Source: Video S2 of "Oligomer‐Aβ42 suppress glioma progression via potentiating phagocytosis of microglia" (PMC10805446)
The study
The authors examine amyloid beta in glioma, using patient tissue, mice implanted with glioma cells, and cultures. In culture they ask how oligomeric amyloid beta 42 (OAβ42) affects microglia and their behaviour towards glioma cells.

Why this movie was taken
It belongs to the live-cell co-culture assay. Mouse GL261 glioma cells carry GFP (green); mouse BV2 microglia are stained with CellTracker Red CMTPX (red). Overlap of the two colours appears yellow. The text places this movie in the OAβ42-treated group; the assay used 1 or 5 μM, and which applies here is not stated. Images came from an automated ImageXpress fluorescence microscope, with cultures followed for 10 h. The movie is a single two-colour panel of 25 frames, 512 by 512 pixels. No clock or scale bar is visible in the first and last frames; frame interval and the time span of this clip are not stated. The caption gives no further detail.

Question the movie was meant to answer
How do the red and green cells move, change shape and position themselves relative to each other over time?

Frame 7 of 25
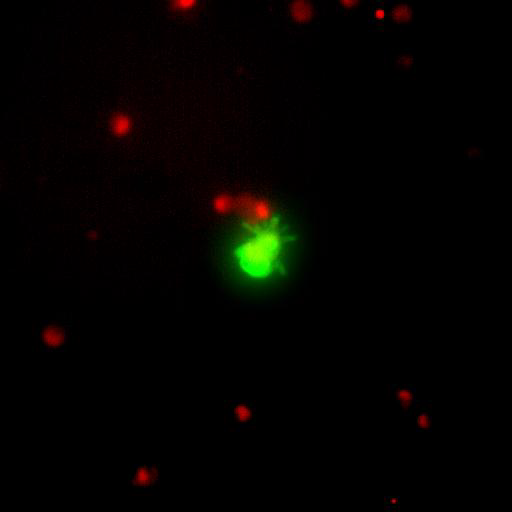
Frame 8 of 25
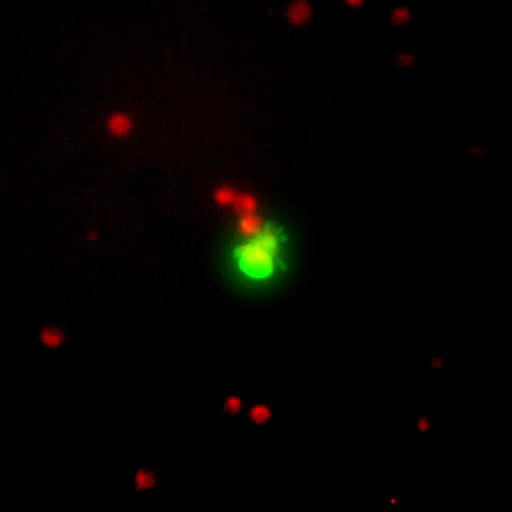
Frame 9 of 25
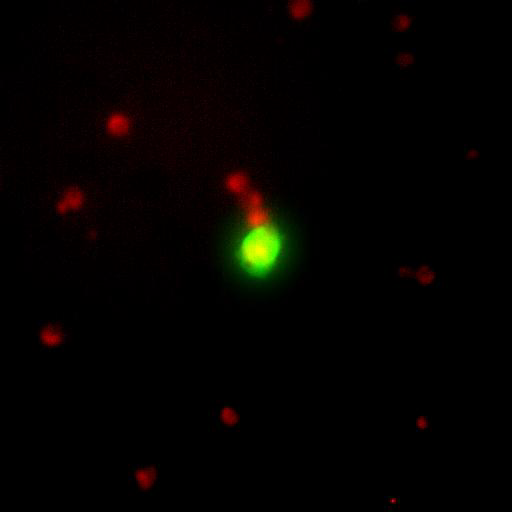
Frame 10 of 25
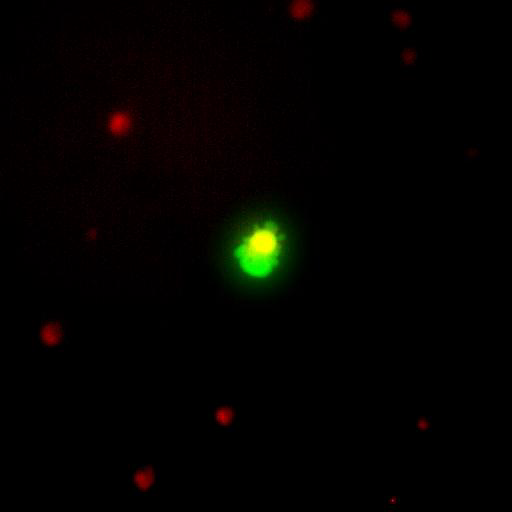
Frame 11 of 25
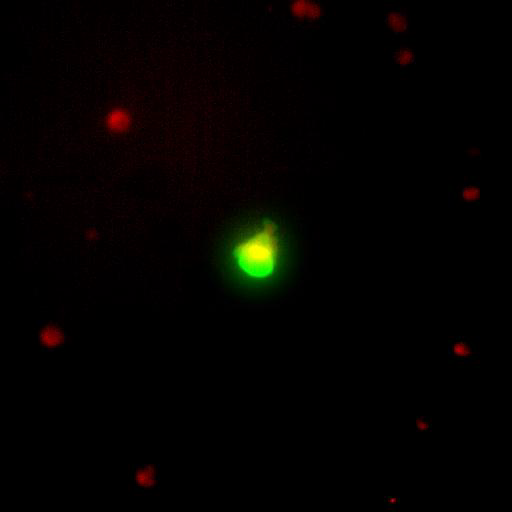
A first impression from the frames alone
CMTPX-positive body ends up bordered by glioma GFP, the reverse of the layout expected if a microglia had engulfed the tumour cell. Seen: CMTPX signal appears within the glioma outline (frames 7-9), becomes a sharp disc about the size of a microglia (frame 10), and stays to the end. In frames 20-23 a GFP-rich rim surrounds it. The glioma cell keeps changing shape and stays GFP-bright. Established: if a microglia had enclosed the tumour cell, CMTPX cytoplasm should lie outside GFP, and tumour cells can take in leukocytes in other work. Inference: the glioma cell may have taken in, or spread over, a whole microglia or a large piece of one. An assay that scores overlap as microglial phagocytosis would then count the direction wrongly. Weak points: the view is flat, the signal is clipped, GFP glare widens the rim, and a microglia simply sitting above or below would look similar.

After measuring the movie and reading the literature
Red dye builds up over a tumour cell
In one green glioma cell, red microglial-dye signal really does build up and stay within the cell's outline, but an even green border is seen in only 4 of 16 frames and can arise whether the red lies inside, above or below, so this flat, clipped movie cannot show which cell took in which.

No depth test exists for this culture, so direction of engulfment cannot be decided from the movie, and the rim control I ran did not separate the layouts.

One glioma cell labelled green was filmed with red-dyed microglia under oligomeric amyloid beta. The first reader saw a red body end up bordered by green and suggested that the tumour cell had enclosed a microglia, the reverse of the authors' claim.

The red gain is real in this cell. Mean red within the outline rises from 32-54 in frames 2-7 to 155-166 in frames 18-25 and stays. The green cell keeps its area.

The details that favoured a whole engulfed microglia are weaker. Red is already inside at frame 2. It climbs mainly over frames 7-9 with red cells still outside. When those vanish at frame 10, the ring around the cell loses about 111k units and the inside gains about 5k, a lower bound because red clips. The red zone is 27-34 px across against a median 15.5 px for compact red cells, with about six times their median red at frame 10; clipping and bleed-through inflate both.

An even green rim occurs in 4 of 16 frames (19, 20, 21, 23). In the other 12 it is lopsided, and red-rich pixels reach the green edge in several. Equal-sized labels built from real red cells give a 4.3-5.6 px rim if green is much brighter and red barely reaches the ceiling, matching the measured 4.4-5.3 px. Against that, late red is clipped, and with red at twice the ceiling the native-size model gives only 1.6-2.8 px. A smaller inner body gives 5.3-7.1 px. The rim fits more than one layout.

Bleed-through alone is not enough: some clipped green pixels hold almost no red. In the other movie, 0 of 1 cells formed a red zone.

I favour microglial red lying on, under or against the cell in a flat view (40%). Against it, the red follows the cell through shape changes to the end. Dye transfer or fusion (20%), tumour-cell engulfment (15%), microglial engulfment (13%) and optical causes (12%) remain.

The paper asserts microglial engulfment from these videos, with an index based on loss of green cells; the green cell here survives, and the Fig. 5A treated row appears to be another field. Tumour cells engulfing leukocytes is known. Glioma engulfing microglia would be new but is unproven. The movie is a caution about reading direction from overlap, not evidence of reversal.

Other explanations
1. Dye or cytoplasm transfer, or fusion: about 20%. For: gradual rise, late red over 58-66% of green area, mixed red and green protrusion, more red than one typical microglia. Against: compact zone in f10-17 with a bright green, red-poor lower pole (5th percentile of red where G>250 is 4-24 in the frames sampled).
2. Glioma cell enclosed a microglia or pieces (first reader): about 15%. For: compact lasting zone; even rim in 4 of 16 frames; the inner-body model roughly fits the rim and red area fraction. Against: uneven rim in 12 of 16; no entry step seen; zone too large for one typical microglia; neighbours vanish at f9-10 with little measured gain.
3. Microglia enclosed the glioma cell (authors): about 13%. For: red at the edge at times. Against: no red shell outside green seen, GFP footprint not lost; a thin shell would be hidden by green glare.
4. Bleed-through, autofluorescence or focus: about 12%. For: red present at f2 following the round body; clipped green hides any rise. Against: clipped green can hold almost no red; bright cells at upper right in S1 have red/green 0.04-0.06.

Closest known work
Nearest: PMC4653004 (opened in passages): marker staining of human tumours from seven organs; tumour cells were the outer cell in 93% of cell-in-cell structures, including around leukocytes. Same: tumour cell as engulfer. Differs: fixed epithelial tumours, no glioma.
PMC8325834 (opened, abstract and first results): two tumour and two non-tumour lines take in stained leukocytes at 1.0-8.1%, more when leukocytes are dying. Differs: no glioma or microglia in the part read.
PMC8534218 (opened in passages): review listing cancer cells as outer cell and leukocytes as inner cell for cannibalism and emperipolesis.
PMC4653907 (opened in passages): macrophages and GFP breast cancer cells fuse at about 2%; bears on rival 1.
PMC5124743 (opened in passages): live zebrafish imaging; microglia contact human glioblastoma cells without engulfing them.
Left as new if proven: glioma cell as host and microglia as the inner cell, under OAβ42. It is not proven here.

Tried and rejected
Rim as evidence of direction: rejected, since equal-sized labels and an inner body both give rims near the measured width. Single-microglia entry: not matched by size or integrated red, within clipping limits. Steady bleed-through: does not explain the rise alone. 'Artefact' here means the enclosed layout cannot be separated from flat projection and clipping; it is a judgement, and the red gain itself is real. Frame 1 has another display scale (red background 83) and was left out. No identical consecutive frames in f2-25. The ring R/G in a check failed (division by zero) and is unused. Outlines in f4-9 merge with touching red cells and are not used for the rim. In the 1.7-times template enlargement blur is enlarged too, so those rims are overestimates.

